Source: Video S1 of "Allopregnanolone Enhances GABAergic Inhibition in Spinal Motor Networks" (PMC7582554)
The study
The authors grow organotypic co-cultures of spinal cord and surrounding muscle from embryonic (E13–15) C57BL/6J mice, as 300 µm slices kept in roller tubes. They use video microscopy and electrical recordings to test how allopregnanolone and the anaesthetic propofol act on spinal neurons and muscle activity.

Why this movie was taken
It introduces the preparation, with muscle activity and action potential firing of spinal neurons recorded simultaneously. In the study, spikes are recorded with a glass electrode in the ventral horn, and muscle movement is read from brightness changes at high-contrast fibre borders. No fluorescent marker is mentioned. The movie opens and closes with title cards. The study's videos were made at 30 Hz and 320x optical magnification; the playback speed, scale, panel layout and any drug treatment in this movie are not stated.

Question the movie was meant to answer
Do the muscle fibres move, with what pattern over time, and how does any movement relate to the firing of spinal neurons?

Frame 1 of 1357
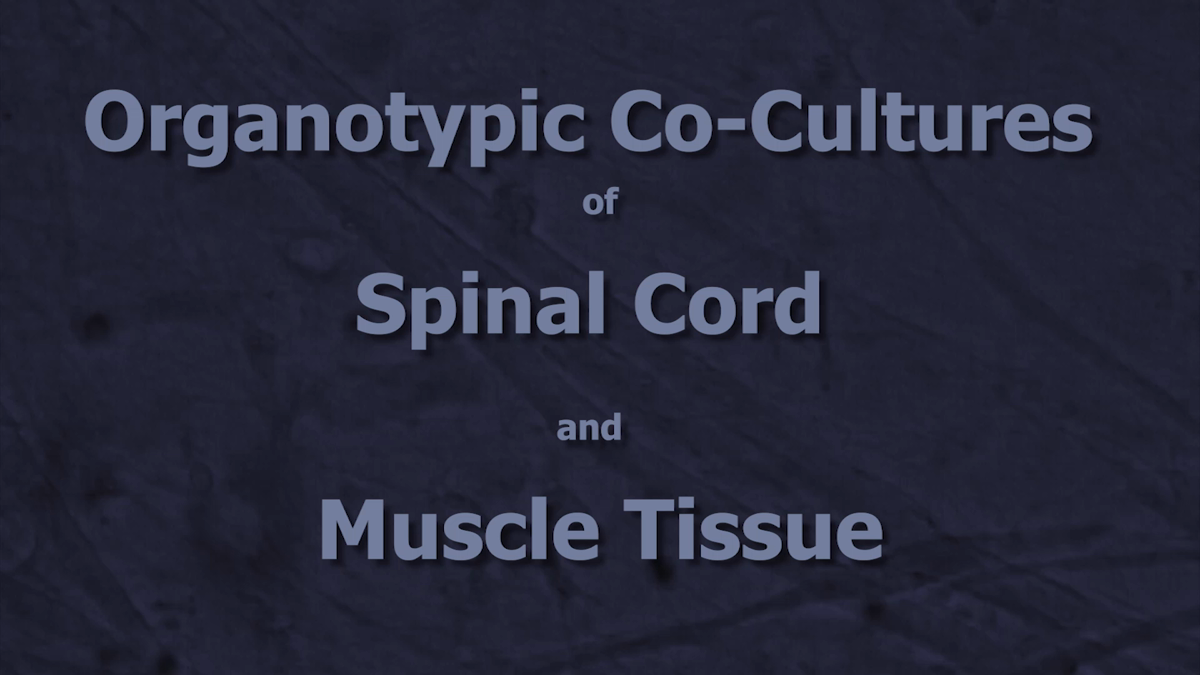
The system is a rebuilt piece of the motor pathway: a slice of embryonic mouse spinal cord grown together with the muscle that surrounded it. In such cultures, ventral horn motoneurons are known to extend axons into the muscle, where myoblasts fuse into long multinucleated fibres. Motoneuron spikes release acetylcholine at the neuromuscular junctions, the fibre membrane depolarises, calcium leaves the sarcoplasmic reticulum, and actin and myosin shorten the fibre. Excitatory interneurons recruit one another into bursts, while GABA and glycine receptors restrain them, although both can be depolarising in very immature neurons. With no brain or sensory input from a limb, any rhythm would have to come from the tissue itself.

The experiment pairs spikes from a ventral horn electrode with movement of fibre borders, asking whether the fibres contract in step with spinal firing. Embryonic muscle can also twitch on its own, so timing between the two matters.

Behind the title, long, thin, roughly parallel structures cross the tissue obliquely, probably elongated muscle fibres, with scattered rounded cells or dark debris among them. That fits muscle that has survived and differentiated, but one still image cannot show contraction, innervation or firing, and no spike trace is visible yet.

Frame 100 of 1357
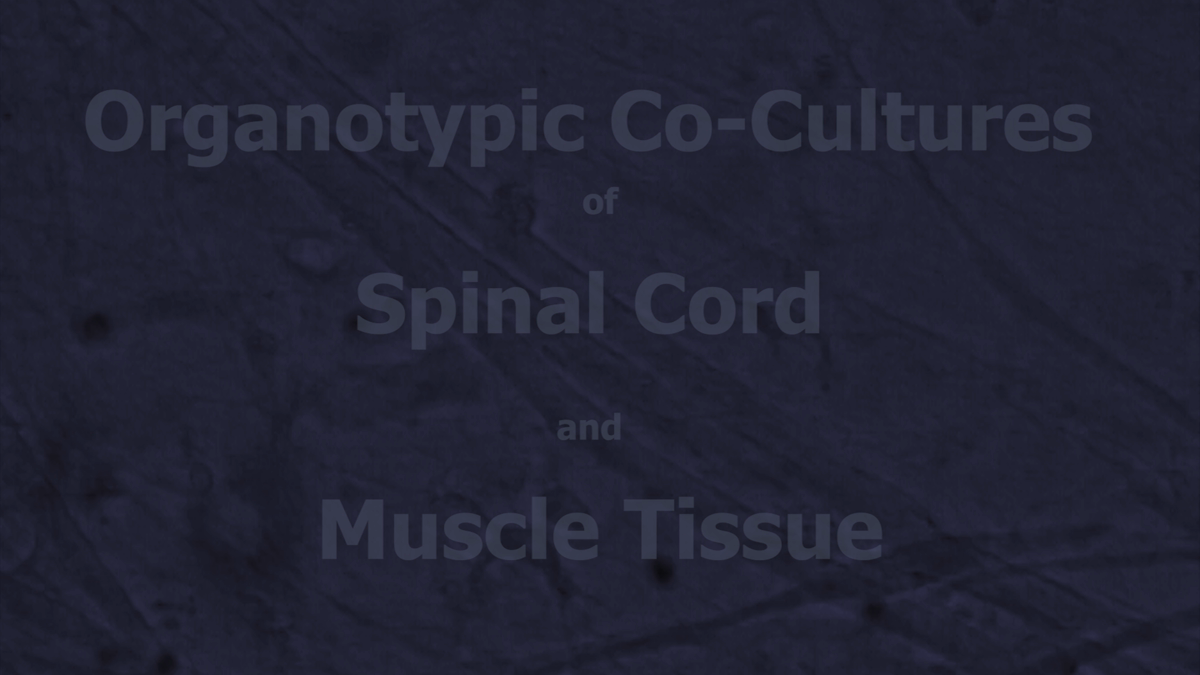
The muscle shows no contraction over this interval: the long fibres, the rounded cells beside them and the dark bodies all keep their positions while the title fades. This cannot be read as a silent motor network, because the tissue behind the title may be a single still image, and no spike trace is shown to say whether the ventral horn neurons are firing.

With the lettering nearly gone, the fibres are easier to follow. Most run together obliquely, while another group crosses at a different angle near the lower edge. Myotubes probably aligned with their neighbours as they fused and grew, without the tendons and skeleton that would set one common axis. If so, each group would pull along its own axis when activated, so a shared spinal drive could move fibre borders in different directions.

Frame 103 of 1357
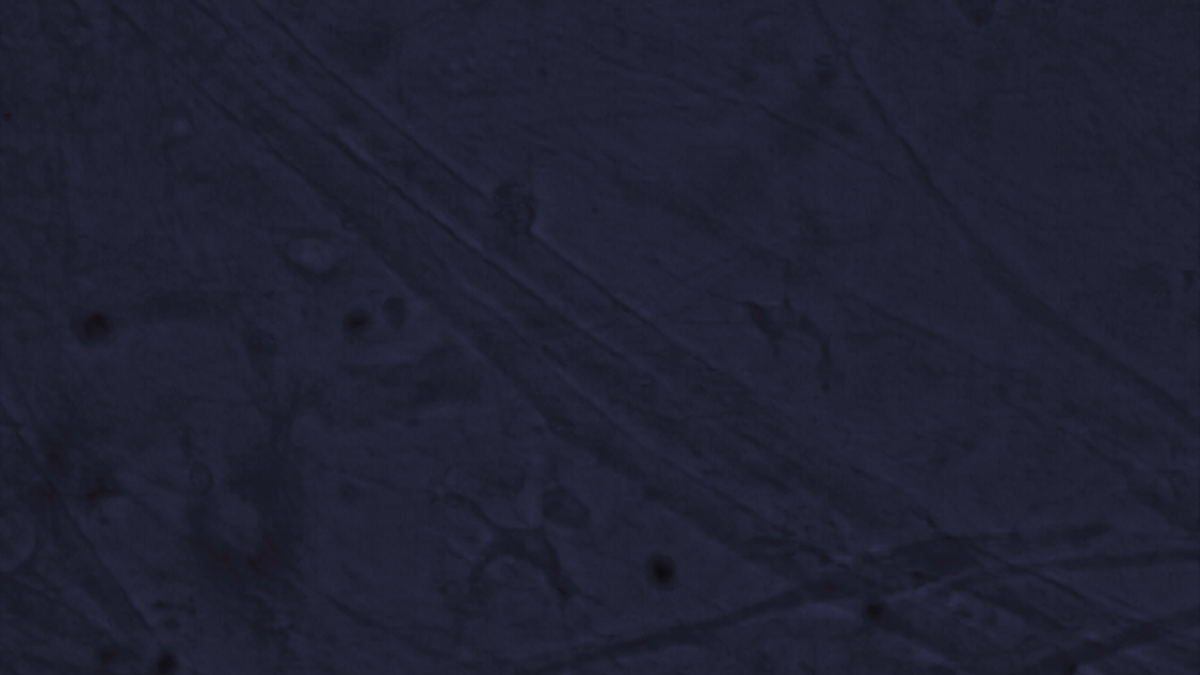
The muscle gives no sign of movement over these three frames: with the lettering gone, the thick fibres in the central bundle, the rounded cell against its edge and the dark bodies hold the same positions as before. This cannot be called rest or quiescence, since the picture may be a still, a pause between contractions would look the same, and there is no spike trace.

The clear view shows a mixed tissue. Several broad myotubes lie side by side with sharp borders, which is where even a small shortening should change local brightness. Between the fibres sit branched cells with a few tapering processes. Without a marker these could be fibroblasts, glia or macrophages, and their shape alone does not make them neurons. Fibroblasts and matrix probably anchor the fibres in place of tendons. If so, a contracting fibre should tug its attached neighbours while more distant cells stay still, which would separate true contraction from drift of the whole slice.

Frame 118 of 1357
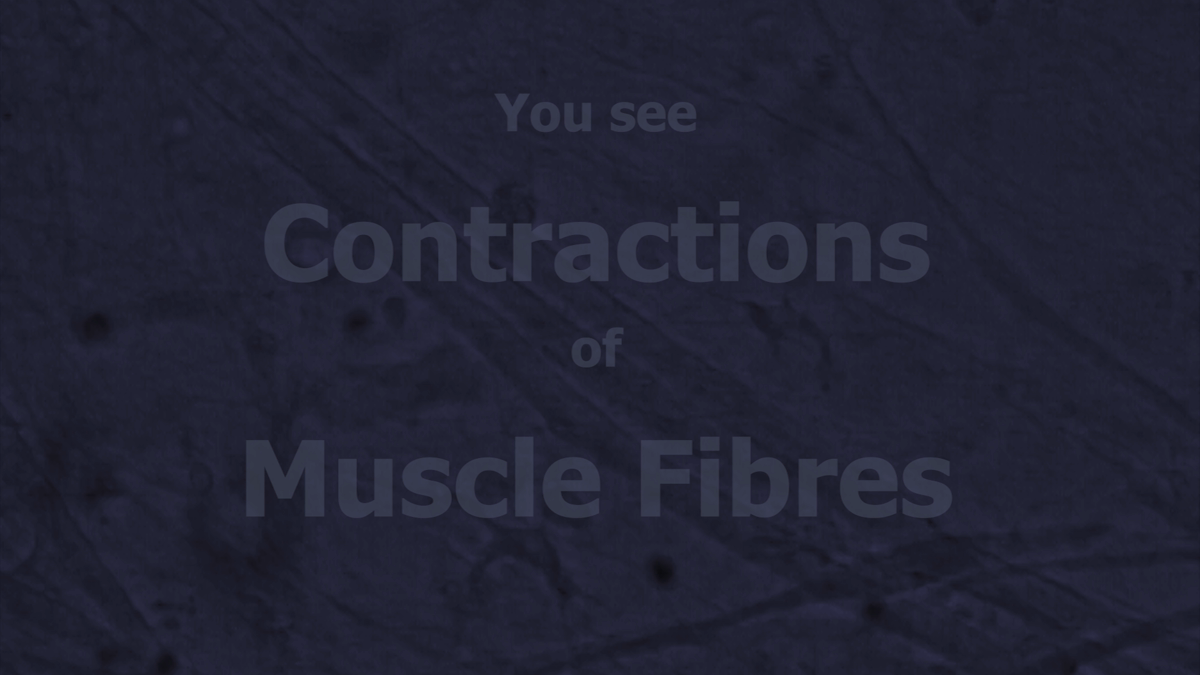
The muscle shows no shortening between these two moments: the central fibres, the rounded cell on their border and the dark bodies on either side all hold their positions. The authors' caption now calls the tissue muscle fibres and announces contractions, which supports the earlier reading of the long parallel structures as myotubes, although it does not identify every strand or the branched cells.

Matching positions cannot exclude a twitch in between. If playback is 30 frames per second in real time, the gap is about half a second. Immature muscle typically contracts and relaxes within a few hundred milliseconds, as calcium is released and then pumped back into the sarcoplasmic reticulum, so a whole twitch could fit. The background may also still be a frozen image. The caption says that the fibres contract, but not what drives them: with no spike trace yet, motoneuron drive and spontaneous muscle activity both remain possible.

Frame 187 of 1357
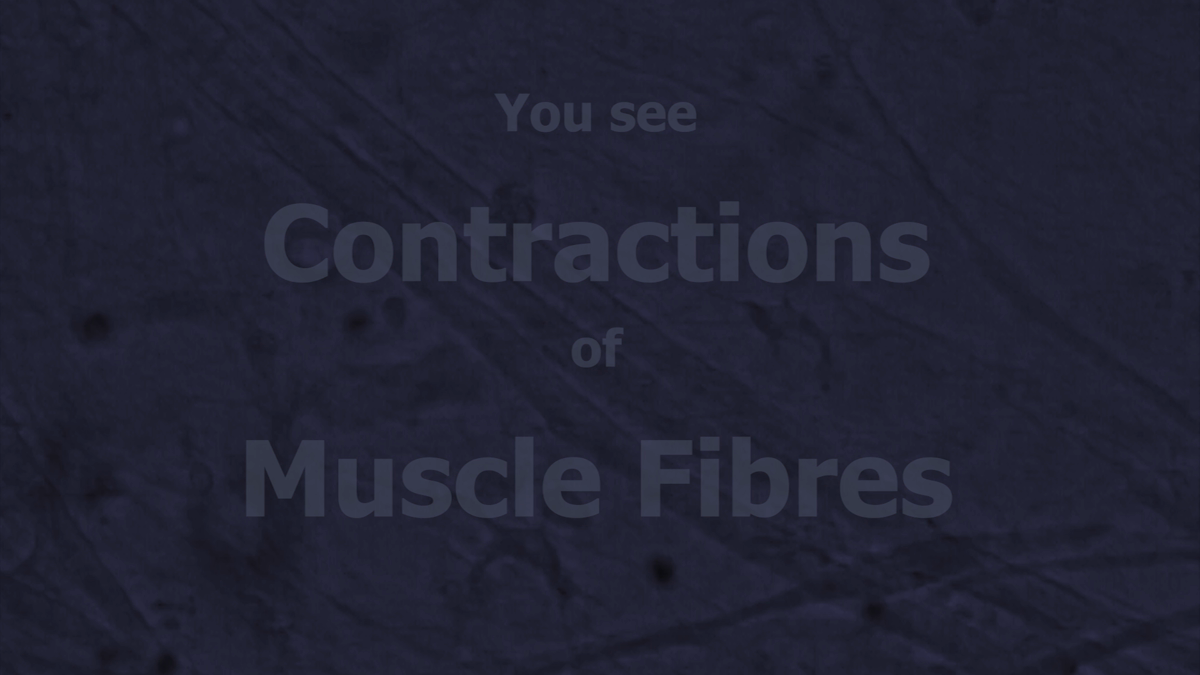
The muscle shows no shortening at any moment sampled over this stretch: the central fibres, the crossing group near the lower edge, the rounded cells and the dark bodies keep their positions while the caption brightens and fades. If playback is real time at 30 frames per second, this lasts about 2.3 seconds, longer than a single twitch. A sustained contraction or steady drift should therefore have displaced the fibre borders, although brief twitches could fall between the sampled moments.

The stillness does not show that the fibres cannot contract. In other embryonic spinal cultures, network bursts are often separated by silent periods of seconds or longer, as synapses and excitability recover, so resting muscle would fit such a pause. A frozen background behind the caption explains it equally well, and probably more simply. With no spike trace, motoneuron firing remains unknown.

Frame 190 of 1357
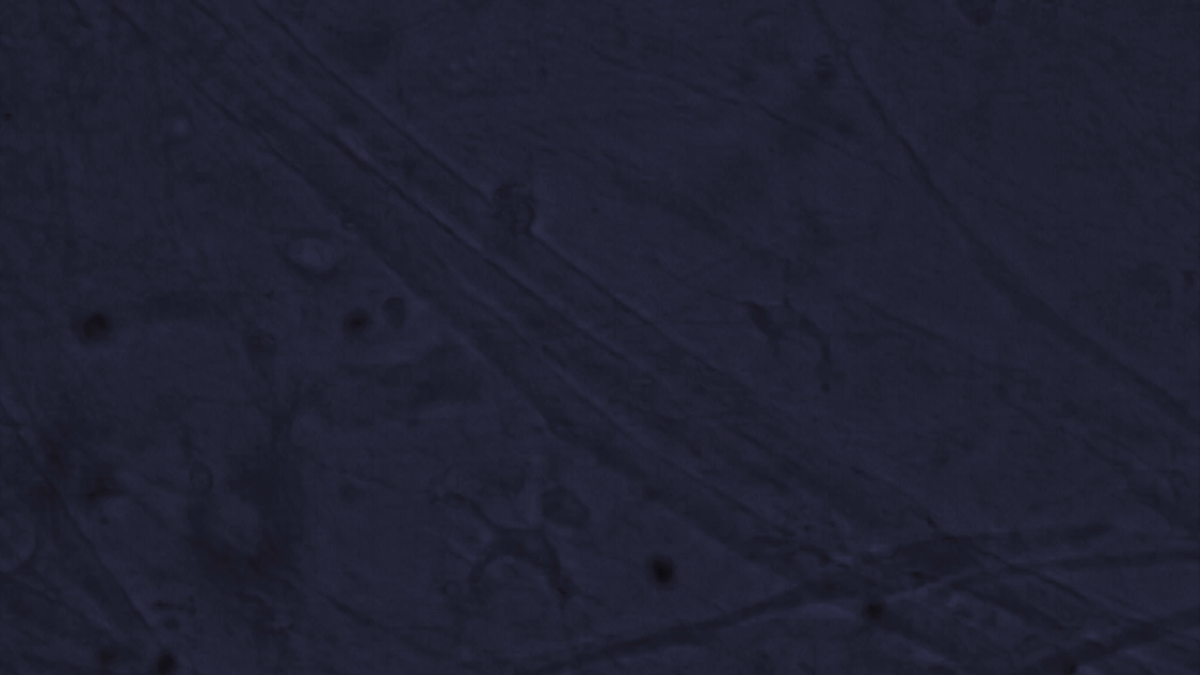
The muscle fibres show no change across these three frames: as the caption disappears, the borders of the central bundle, the rounded cell against its edge and the dark bodies beside it keep the same positions. If playback is real time, this is about a tenth of a second, which could catch the rise of a twitch but says little about rhythm. The unchanging match since the title makes a held image the likelier reading, so the frames do not show whether these fibres are relaxed. In truly resting fibres, calcium would be held in the sarcoplasmic reticulum and tropomyosin would block most myosin binding to actin.

The uncovered view gives a reference for what a contraction should change. The rounded cell touching the bundle should be carried along if that fibre shortens, whereas the branched cells farther away should move less unless matrix links them to it. No spike trace is shown, so motoneuron firing remains unknown.

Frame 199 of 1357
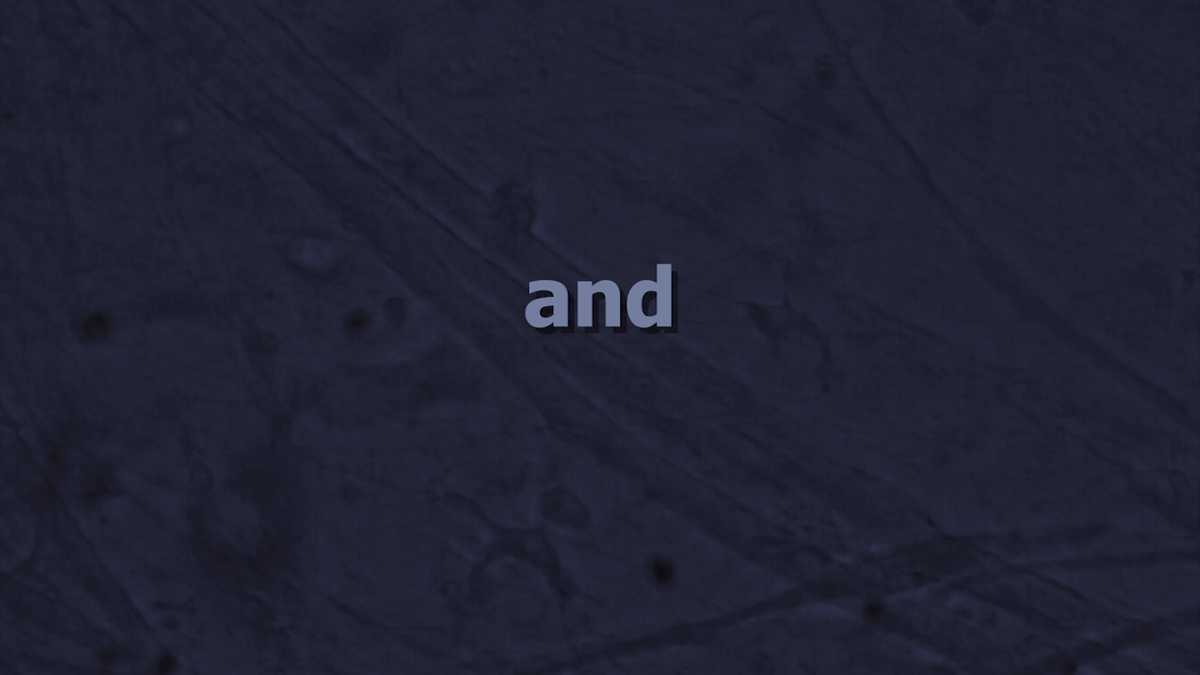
The muscle fibres show no change over these nine frames: the central bundle, the rounded cell on its edge, and the branched and dark bodies nearby all keep their positions while the caption continues with "and". This adds about 0.3 seconds if playback is real time. The picture lacks even the slight flicker expected from live filming, so a held background is the likelier explanation and resting muscle cannot be inferred.

The word "and" probably leads to the second signal, spinal neuron firing, but no spikes are shown yet. When both signals appear, timing will be the test. Axonal conduction, acetylcholine release and calcium release in the fibre together usually take milliseconds to a few tens of milliseconds, so at 30 Hz a driven twitch should begin within about one or two frames of its spikes. The electrode may also sample interneurons, or motoneurons that supply other fibres, so matched bursts would point to shared network drive rather than prove a direct connection.

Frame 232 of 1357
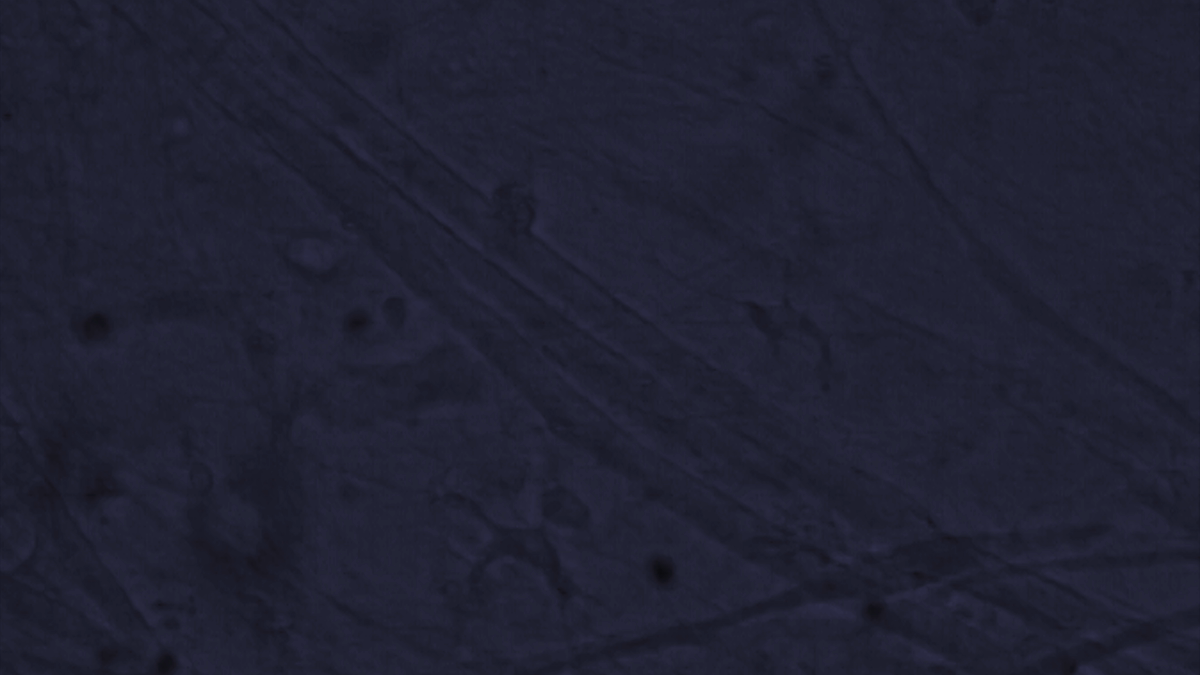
The muscle fibres show no shortening at the moments sampled as "and" disappears: the central bundle, the rounded cell on its edge, the branched cells on both sides and the crossing fibres near the lower edge all keep their positions. If playback is real time at 30 frames per second, this adds about 1.1 seconds, and the fibres have now matched at every sampled moment since frame 100, roughly 4.4 seconds.

Truly resting tissue could look like this between network bursts, and a twitch that relaxed fully could return each border to its starting place unseen. The repeated match, with even the loosely attached-looking rounded cell unmoved, probably favours a held background image, so this stretch should not be counted as a quiet interval in any contraction rhythm. No spike trace has appeared, and whether the ventral horn neurons are firing remains unknown.

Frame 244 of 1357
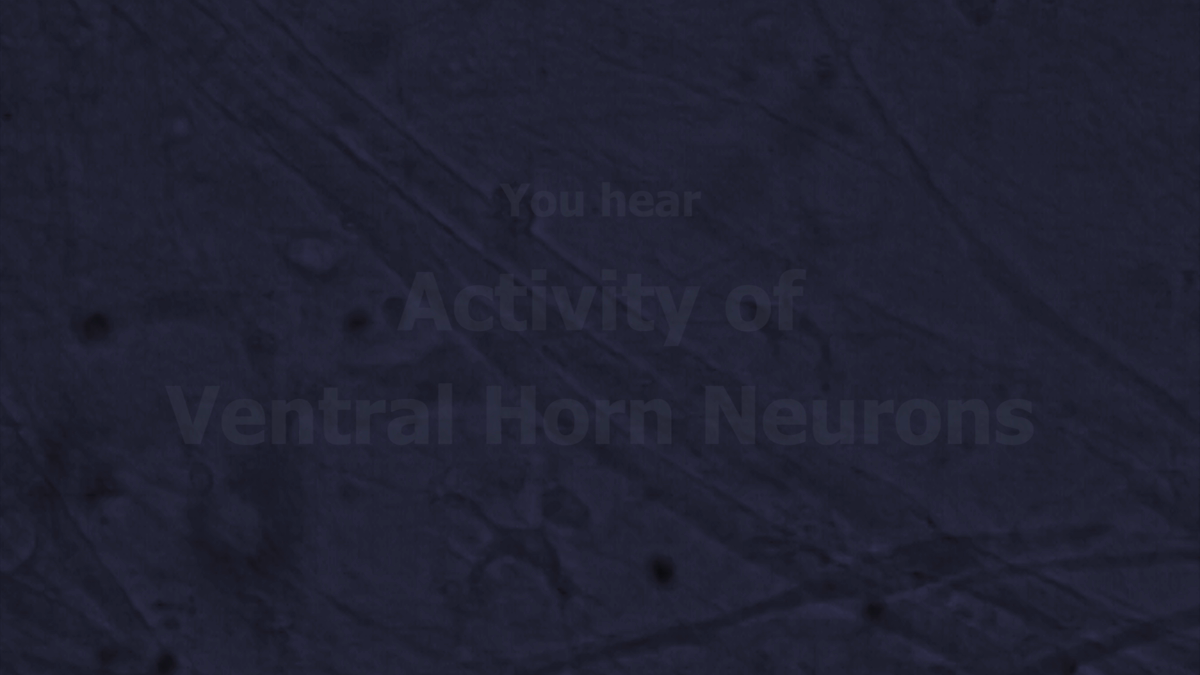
The muscle fibres again show no shortening: behind the new caption, the central borders, the rounded cell and the dark bodies match frame 232, so a held image remains the likeliest explanation. The caption says that ventral horn activity is heard, which corrects my earlier wait for a visible spike trace: the firing is reported by sound, and its absence from the picture says nothing about whether the neurons are active.

As spikes sweep through cells near the electrode, sodium and then potassium currents produce brief voltage changes outside the membrane. Each lasts about a millisecond, so through a loudspeaker it is a click, and a network burst a crackle. The frames alone therefore cannot show whether spikes precede contraction. They can still show whether fibres move together in repeated episodes, as shared spinal drive would predict, or twitch separately, as spontaneously active muscle might. The ventral horn also contains interneurons, so the clicks need not come from motoneurons.

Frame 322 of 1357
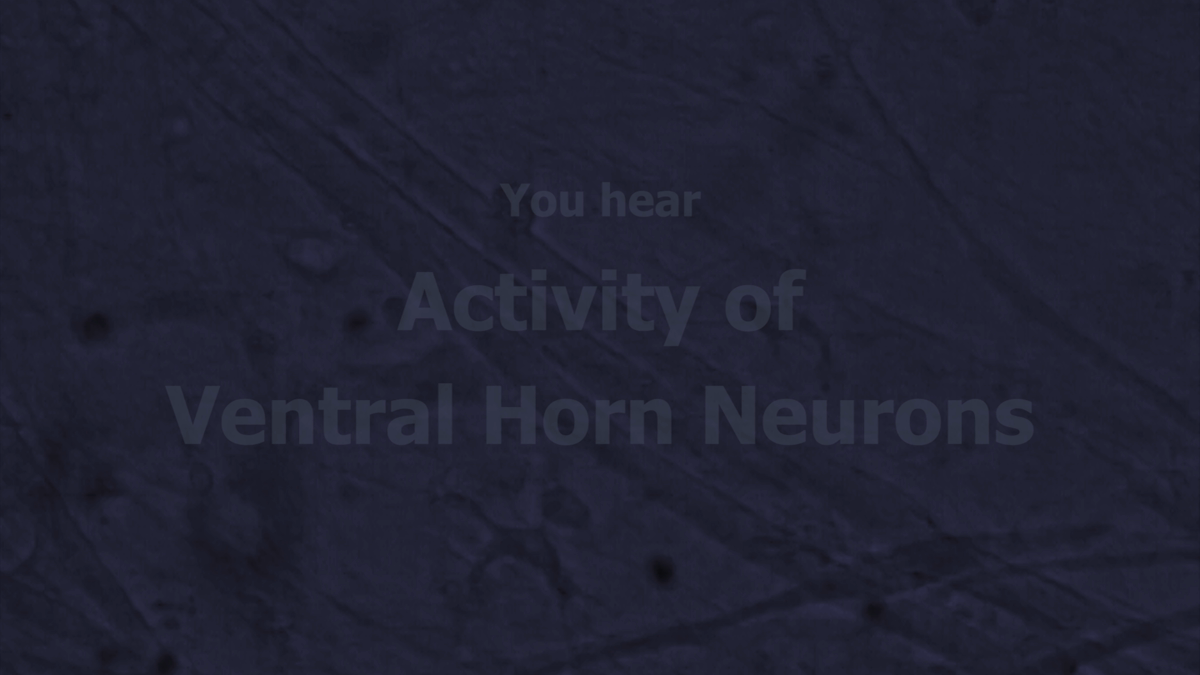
The muscle fibres show no shortening while the caption brightens and fades: the central bundle, the rounded cell on its edge and the crossing fibres match at every sampled moment. At 30 frames per second in real time this adds 2.6 seconds, and a held image is still the likeliest reason, so it says nothing about how often the muscle contracts.

The caption names ventral horn neurons in the plural, so the glass electrode probably picks up several nearby cells at once. A burst would then report many neurons firing together, as recurrent excitation spreads through the network, rather than the output of one motoneuron. Those cells probably lie in the spinal part of the slice, outside this view of muscle, and only motoneuron axons, too thin to identify here, would link the two. The branched cells beside the fibres are therefore unlikely to be the neurons being heard.

